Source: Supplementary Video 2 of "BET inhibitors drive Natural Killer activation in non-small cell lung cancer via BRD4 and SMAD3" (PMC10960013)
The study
The authors test how BET inhibitors, drugs that block proteins reading acetylated histones, affect immune cells from human non-small-cell lung cancer, using patient samples, cell lines and mice.

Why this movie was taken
It is a live co-culture of cancer tissue-originated spheroids (CTOS, 3D tumour cell aggregates) from a lung adenocarcinoma patient with natural killer (NK) cells purified from the same patient's tumour. Two panels side by side: left, vehicle (DMSO); right, the BET inhibitor OTX015 (1 µM in the methods). NK cells were treated for 24 h before the co-culture and treatment continued during it. Red is a live-cell dye loaded into the NK cells before mixing; tumour cells are unstained and seen in the grey transmitted-light image. Incucyte live imaging; the supplement says 4x, while a related figure says 10x. Scale bars 300 µm. Frame interval and total duration are not given, and no clock is visible in the first and last frames.

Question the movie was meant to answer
How do the spheroids and the red NK cells behave over time with vehicle or OTX015, and do the two conditions differ?

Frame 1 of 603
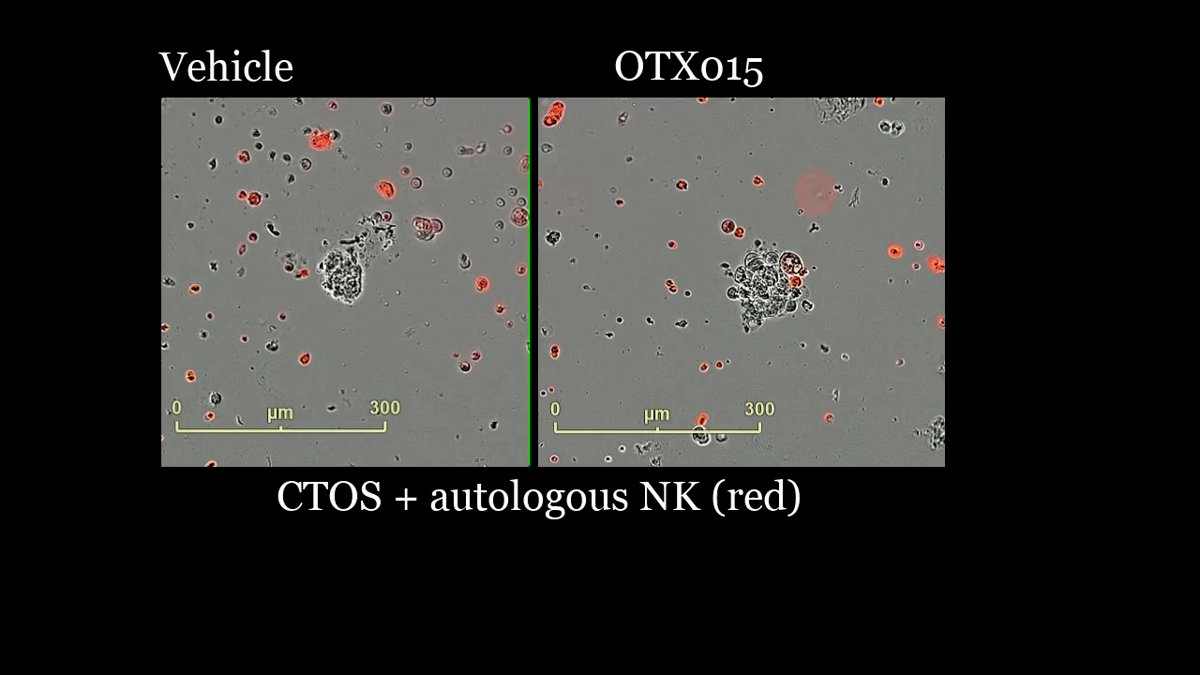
Two cell populations from one patient's lung adenocarcinoma share each well: a spheroid of unstained tumour cells and dye-loaded natural killer (NK) cells taken from the same tumour. NK cells crawl over targets and weigh activating against inhibitory receptor signals. If activation wins, they form a synapse and release perforin and granzymes, which kill the target. NK cells taken from lung tumours have impaired killing (PMC3563113). OTX015 displaces BET proteins such as BRD4 from acetylated histones and so changes transcription. Whether that should help NK cells is not obvious: in blood NK cells, losing BRD4 or adding the related drug JQ1 reduced killing (PMC7953504). The drug stays in the co-culture, so it also reaches the tumour cells, and the movie alone cannot separate the two effects.

At the start, most NK cells are scattered, rounded and away from the tumour. In vehicle, the spheroid is compact, roughly 60 by 85 µm, with debris beside it and a few labelled cells nearby. In OTX015, the spheroid is larger, about 120 µm across, and looser, with individual rounded cells bulging from its edge; labelled cells already touch one side. One of these is about 30 µm wide and vacuolated, too large for a typical NK cell, so it may be a macrophage or a tumour cell that took up dye. The spheroids therefore differ from the outset, and contact does not yet show killing.

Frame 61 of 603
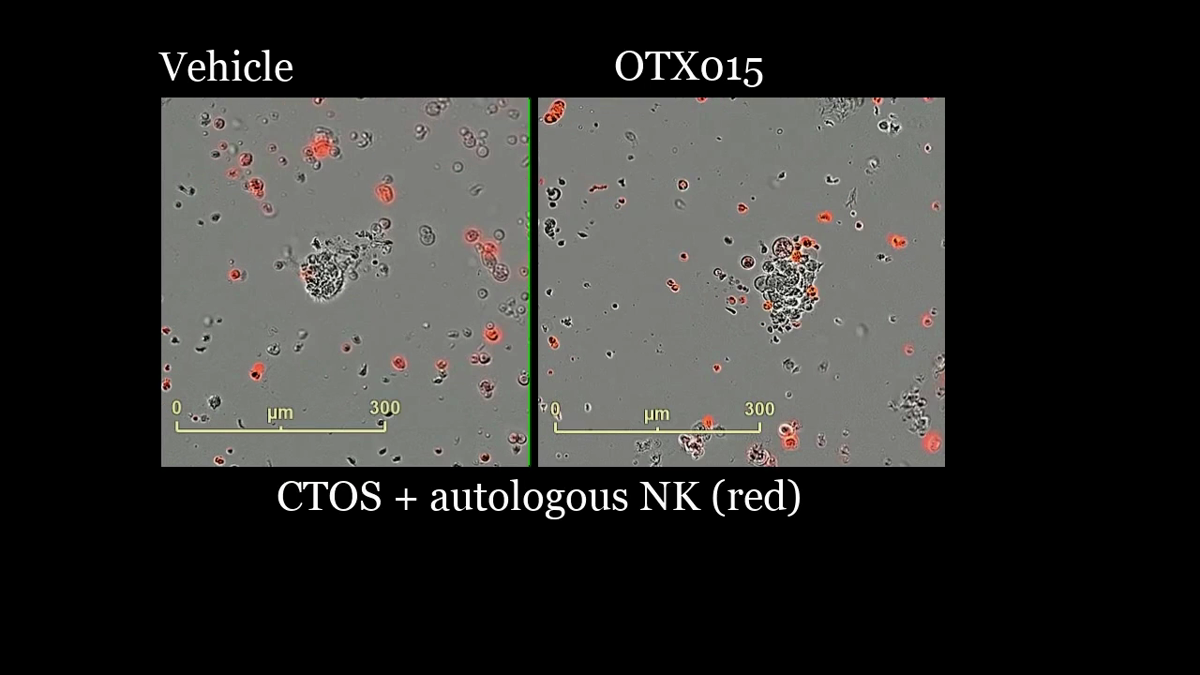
NK cells are now engaging the OTX015 spheroid at several points, and its outer cells are losing cohesion. Labelled cells first sat on one side, then on opposite sides, and now about five or more lie on or against it. The spheroid has become narrower and longer, with small rounded bodies at its far tip and loose cells and fragments along one flank. This would fit granzyme-driven apoptosis, in which dying cells shrink, bleb and detach, but shedding from an already loose aggregate, or direct drug toxicity, could look the same. No single contact can yet be tied to a death, and focus shifts exaggerate how separate the cells look.

In vehicle, the spheroid stays compact at about 60 by 75 µm. One labelled cell came close to its edge and was no longer there later, while another now touches the opposite side; these may be brief contacts. Most labelled cells remain apart from the tumour. The large vacuolated cell persists in OTX015, so it has not lysed.

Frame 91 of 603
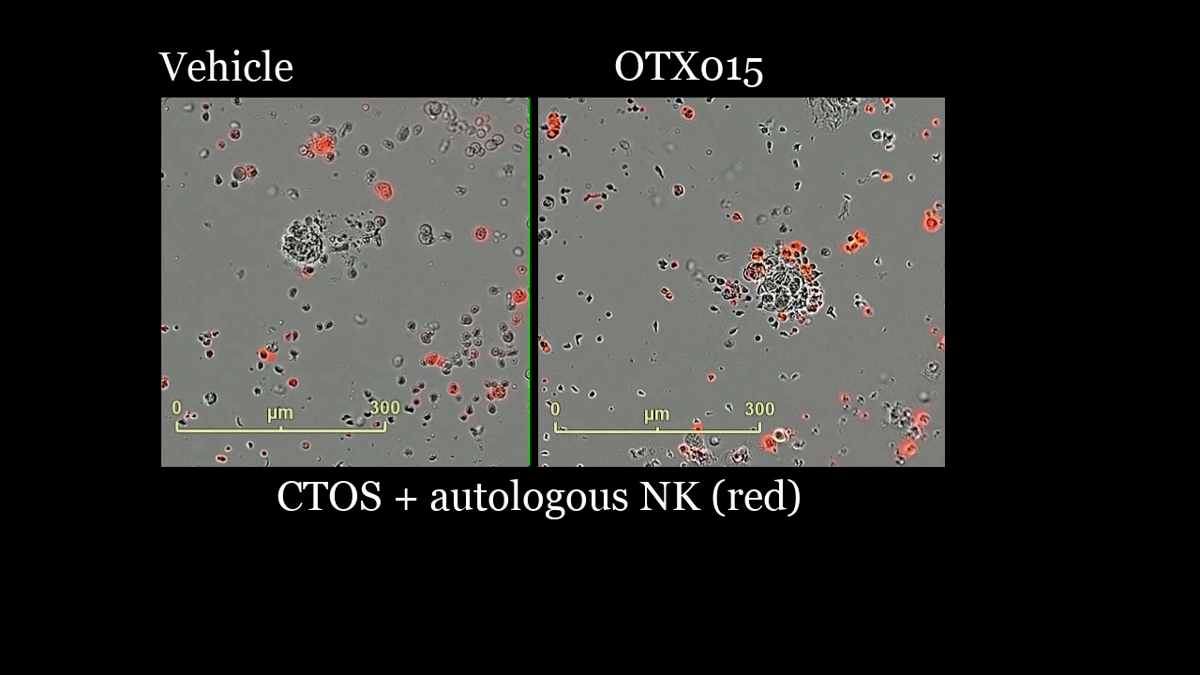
NK cells are gathering on the OTX015 spheroid and staying there. About eight or more labelled cells or small clumps now line its edge, most densely on the side first occupied, and another clump sits on the loose material along one flank. Further labelled cells have clustered a short distance away. Build-up like this suggests stable adhesion and perhaps recruitment by chemokines, although chance encounters followed by sticking would also produce it.

The tumour core has rounded up to about 75 by 90 µm, with large cells still outlined inside, so the earlier narrowing and elongation was at least partly a passing change of shape, not steady loss of cohesion. Killing is still unproven. A large vacuolated cell on the flank now carries stronger label, perhaps from overlying NK cells or dye uptake.

In vehicle, the spheroid travels about 50 µm with its debris, staying compact at about 65 µm, so it is not anchored to the plate. Just one labelled cell touches it, and NK cells do not accumulate. Many small cells, most with little or no label, have instead come into view well away from it; they may have settled, crawled in or divided, and NK cells with little dye could be among them.

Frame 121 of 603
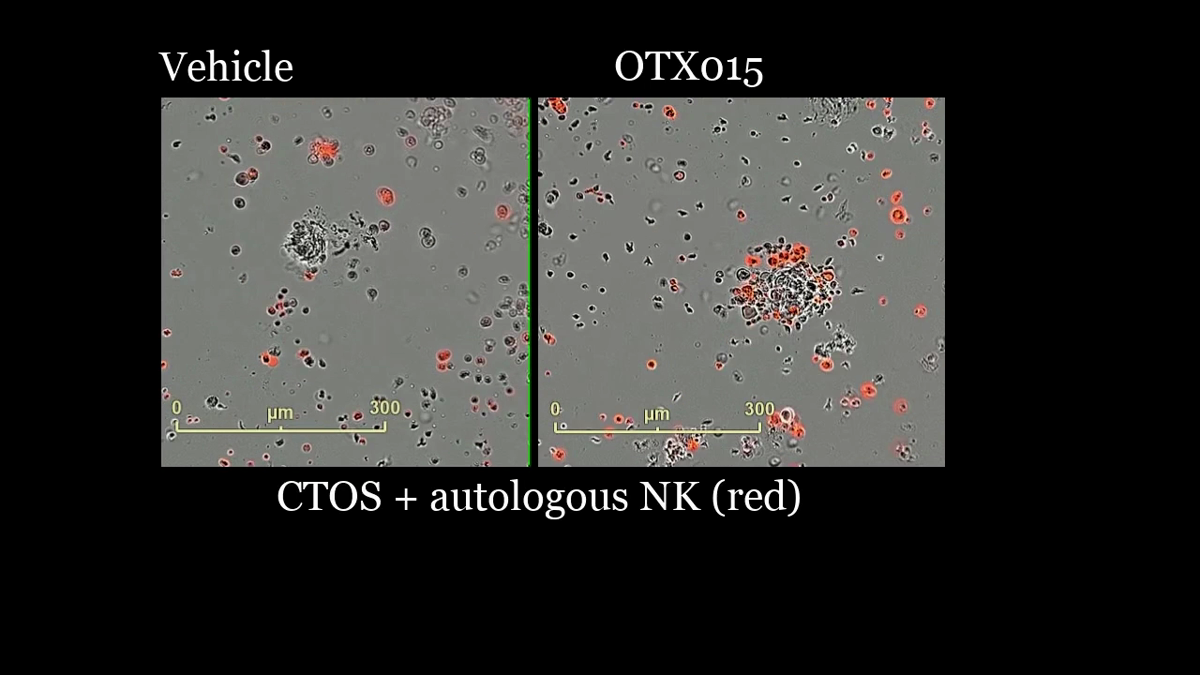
The OTX015 spheroid is becoming crowded by small cells while NK cells keep holding on to it. Large outlined tumour cells can still be made out in the middle, but a crowd of smaller, granular, rounded bodies now rings them, and the mass has spread to roughly 160 µm across as the loose flank material merged with it. Tumour cells rounding and shrinking under attack would fit, but many of the small bodies could be weakly labelled NK cells, so the wider outline is not tumour growth.

Labelled cells form a dense row along one side and also lie on the flank, the opposite edge and over the body. The large vacuolated cell can no longer be followed; a smooth, swollen, unlabelled cell on that flank may be dying. A debris clump nearby may have drifted in, so it is not evidence of shedding.

In vehicle, the spheroid stays about 60 µm, though its edge looks more ragged. One labelled cell still touches it, while others cluster some 50 µm away without engaging.

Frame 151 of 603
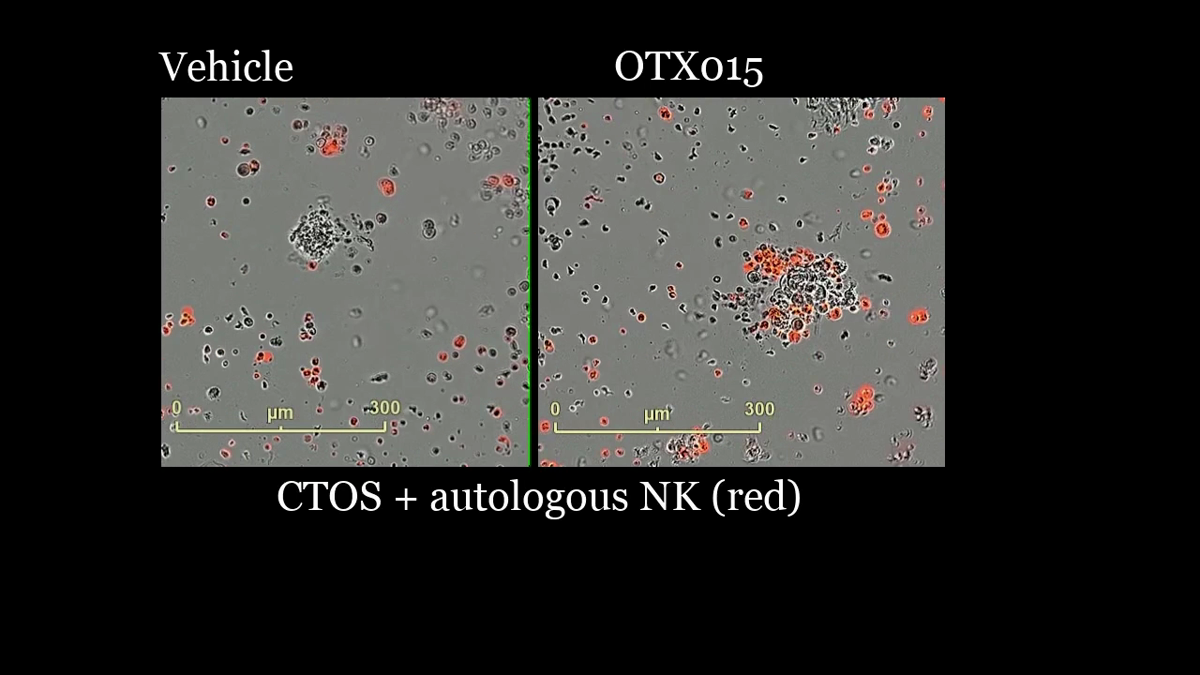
In OTX015, NK cells have consolidated into two dense groups on opposite sides of the spheroid, one of about ten labelled cells on the side first occupied and another along the far edge, partly over the tumour. Sustained, clustered contact fits stable adhesion, and NK cells may also be sticking to each other.

Between these groups, the flank that held a labelled clump and the smooth swollen cell is now a loose trail of small dark bodies and granules. Tumour-cell death and fragmentation could produce this, as could shed debris or NK cells losing label. The swollen cell may instead have moved, since a similar large round cell now lies within the far group. Large rounded outlines remain clear in the core, so the tumour there has not broken up.

In vehicle, the spheroid remains about 60 µm and compact with one labelled cell attached; the nearby NK group now lies farther away, roughly 100 µm off. Small loose cells, most without label, keep increasing in both wells by settling, crawling in or dividing, so many unlabelled small bodies on the OTX015 tumour could be arrivals, not fragments.

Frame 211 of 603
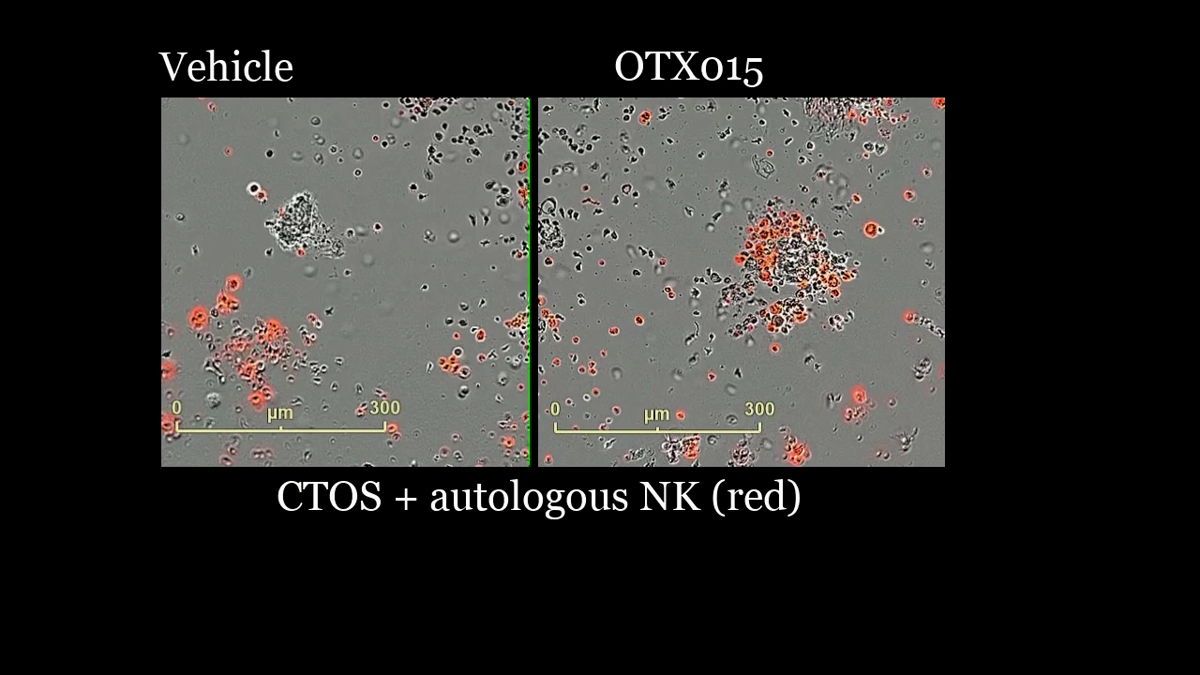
In OTX015, NK cells are spreading over the spheroid rather than staying at its edge. The group on the first-occupied side now forms a patch of closely packed labelled cells over roughly half the tumour, and more line the opposite margin; about half of all label in the field lies within 80 µm of the tumour's centre. The tumour surface between them is mostly small granular bodies, with the large core outlines less clear. A gap now partly separates the loose flank and its labelled cells from the main mass. Loss of tumour-cell adhesion through killing would explain this, but overlying NK cells, focus or drug toxicity could too.

In vehicle, many small cells, labelled and unlabelled, gather about 80 µm or more from the spheroid. The labelled ones look larger and merged partly because they are out of focus. Fixed landmarks nearby stay put, so this is not bulk drift of the field; cells could have crawled, rolled or settled there between images. The spheroid becomes more irregular but holds together. Its attached labelled cell probably remains, suggesting firm adhesion, and a second labelled spot lies on its other side. Labelled cells are plentiful in this well, yet only about 2% of the label lies near the tumour, so the shortage is of contact. That may reflect weak recruitment or adhesion, or simply where the cells settled.

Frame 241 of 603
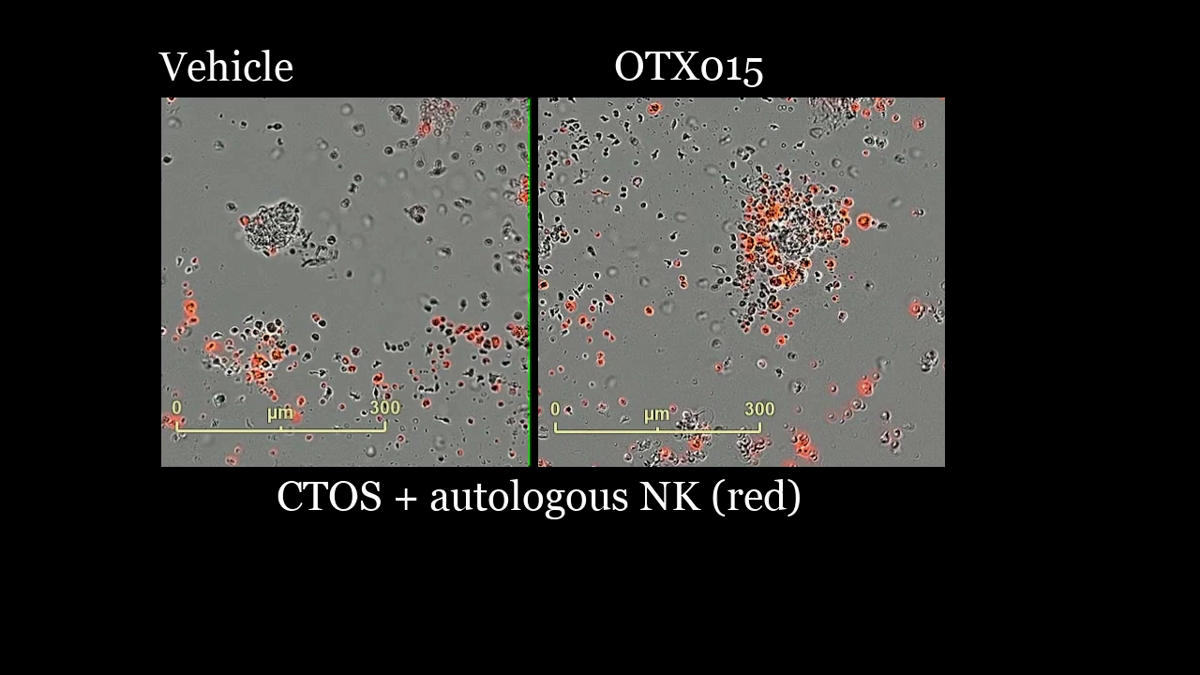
In OTX015, the spheroid is now a loose, mixed aggregate in which NK cells surround a smaller recognisable tumour core. Labelled cells form an arc around a dense granular remnant roughly 60 µm across, while separate small rounded cells extend beyond it, giving the whole aggregate a span of about 170 by 240 µm. Continued killing and detachment of tumour cells would fit this pattern. However, labelled cells may hide part of the core, and the dark bodies could be dying tumour cells or weakly labelled NK cells. The flank gap noted earlier is no longer distinct, so it was not a lasting separation.

In vehicle, the spheroid has become rounder and remains cohesive at about 80 µm, suggesting that its tumour cells still hold together. One labelled cell remains attached, and another now touches the side where a labelled cell had been nearby, so contact alone is not enough to break it up. Most NK cells remain in distant groups. The large cluster is back in focus and resolves into many separate rounded cells, labelled and unlabelled, in much the same place, so the gathering has persisted.

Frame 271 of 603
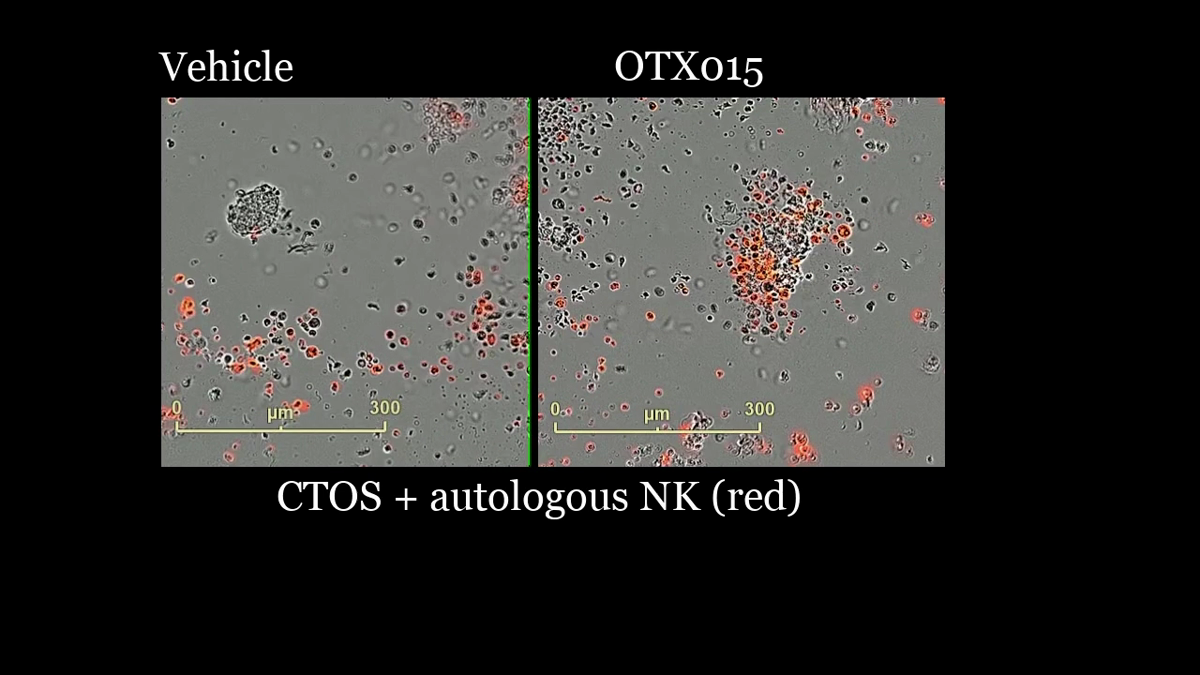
In OTX015, NK cells are packing together on one side of the tumour while its core becomes harder to make out. The granular remnant that stood out before is still present as a patch of small rounded and granular bodies, but its boundary with the surrounding cells is less clear. Labelled cells have gathered into a dense mass on one side, and the large labelled cell that lay just outside now touches the opposite margin. Serial killing followed by fragmentation would blur the core, but so would NK cells lying over it or drug-induced tumour death. A ragged, pale unlabelled body at the edge may be a lysed cell's remains, though its origin was not seen. The aggregate's overall span has hardly changed.

In vehicle, the spheroid stays round and cohesive at about 75–80 µm. The labelled cell on its side is gone while the other remains, so one contact was brief and the other lasts, without visible breakup.

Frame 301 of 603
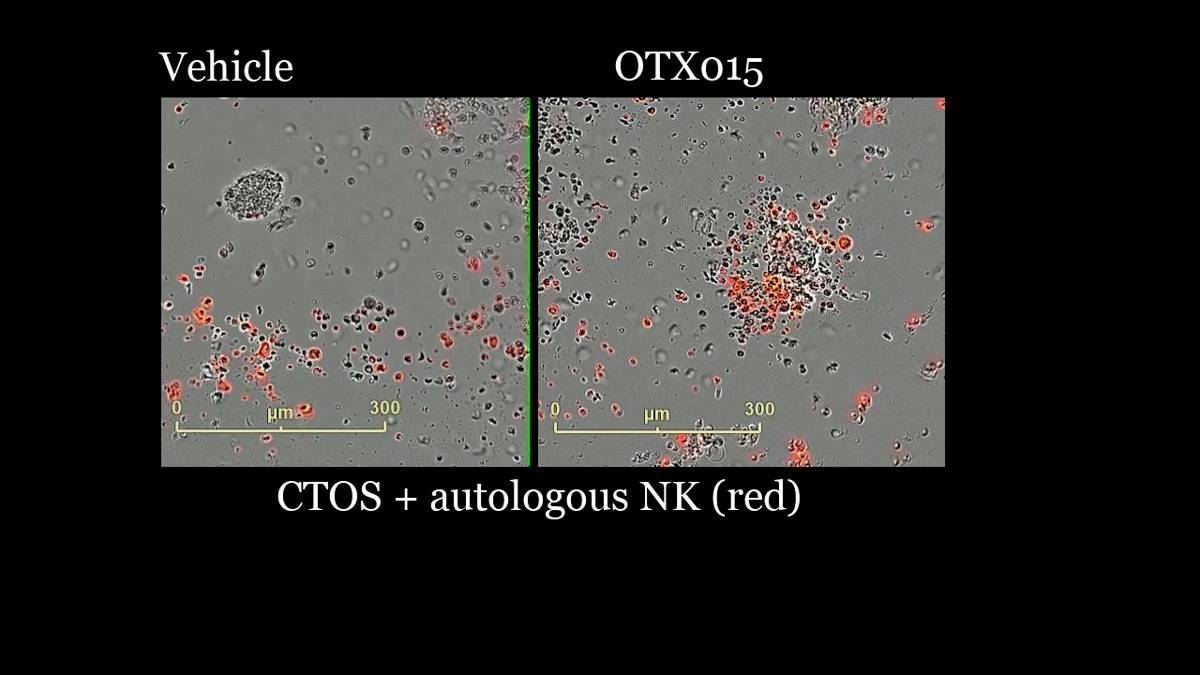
In OTX015, NK cells are redistributing across the tumour, whose outline is obscured by the small cells around it. The densest labelled cells now form a band along the previously crowded side, while fewer cover the middle, where the granular patch is clearer. Individual large cells are hard to make out in it, and many small unlabelled bodies surround it. Accumulating dead tumour cells and fragments would fit this, although overlying or dye-poor NK cells could look the same. The overall span changes little, and the large labelled cell still touches the opposite margin.

In vehicle, the spheroid becomes oval, about 75 by 90 µm, but stays cohesive. Only weak label remains where the NK cell was attached, so that cell may have detached, dimmed or moved out of focus. Other NK cells rearrange at a distance without gathering on the tumour, so sustained engagement still differs between these two wells.

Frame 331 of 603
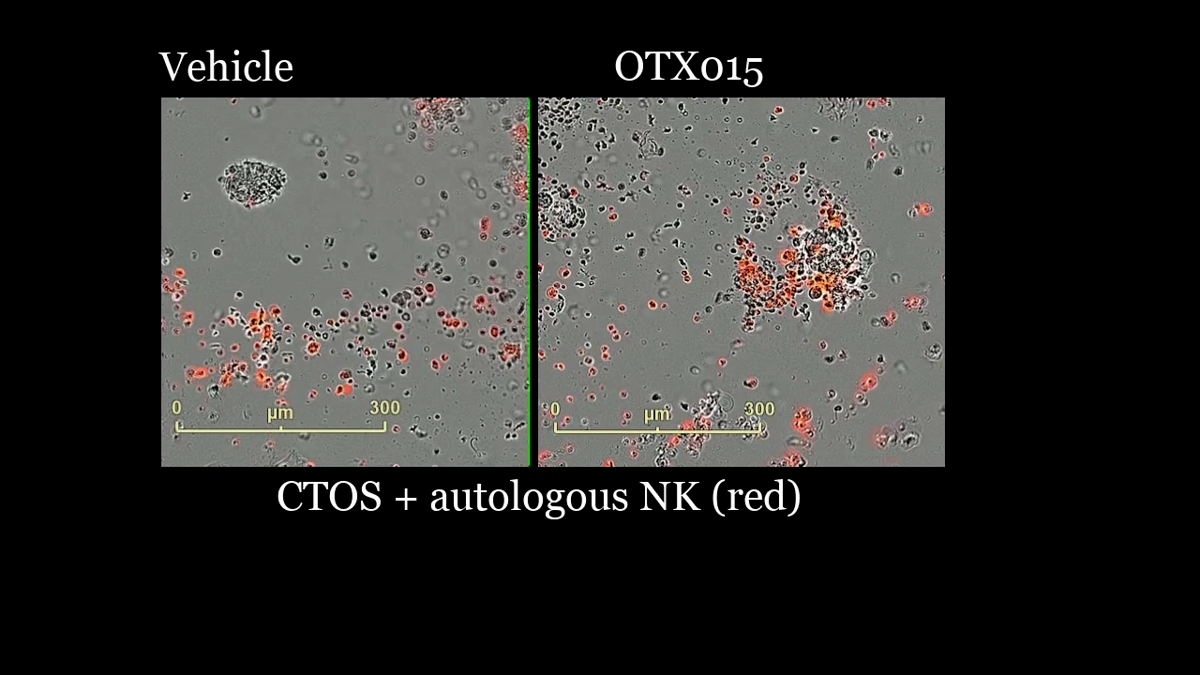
In OTX015, the tumour core comes clear of much of the NK mass. It has moved about 50 µm away from the densest labelled group, which stays where it was, joined to the tumour by a bridge of labelled cells. The core is a tight mass of rounded bodies, about 110 by 130 µm, so it had been largely hidden among small cells. NK cells remain on its two ends and near side. The tumour could have been pulled by NK cells on it, rolled, or drifted; only one image step separates the two states, so the path is unknown. NK cells left behind may be holding the plate or each other more firmly than the tumour.

Clear, swollen, unlabelled bodies now protrude from the opposite margin. Such ballooning fits membrane damage in dying tumour cells, as perforin or direct drug toxicity could cause, but no NK cell is seen attacking them.

In vehicle, the spheroid stays cohesive at about 70 by 95 µm, with faint label at one edge. Its adjacent debris has gone, and most NK cells remain distant.

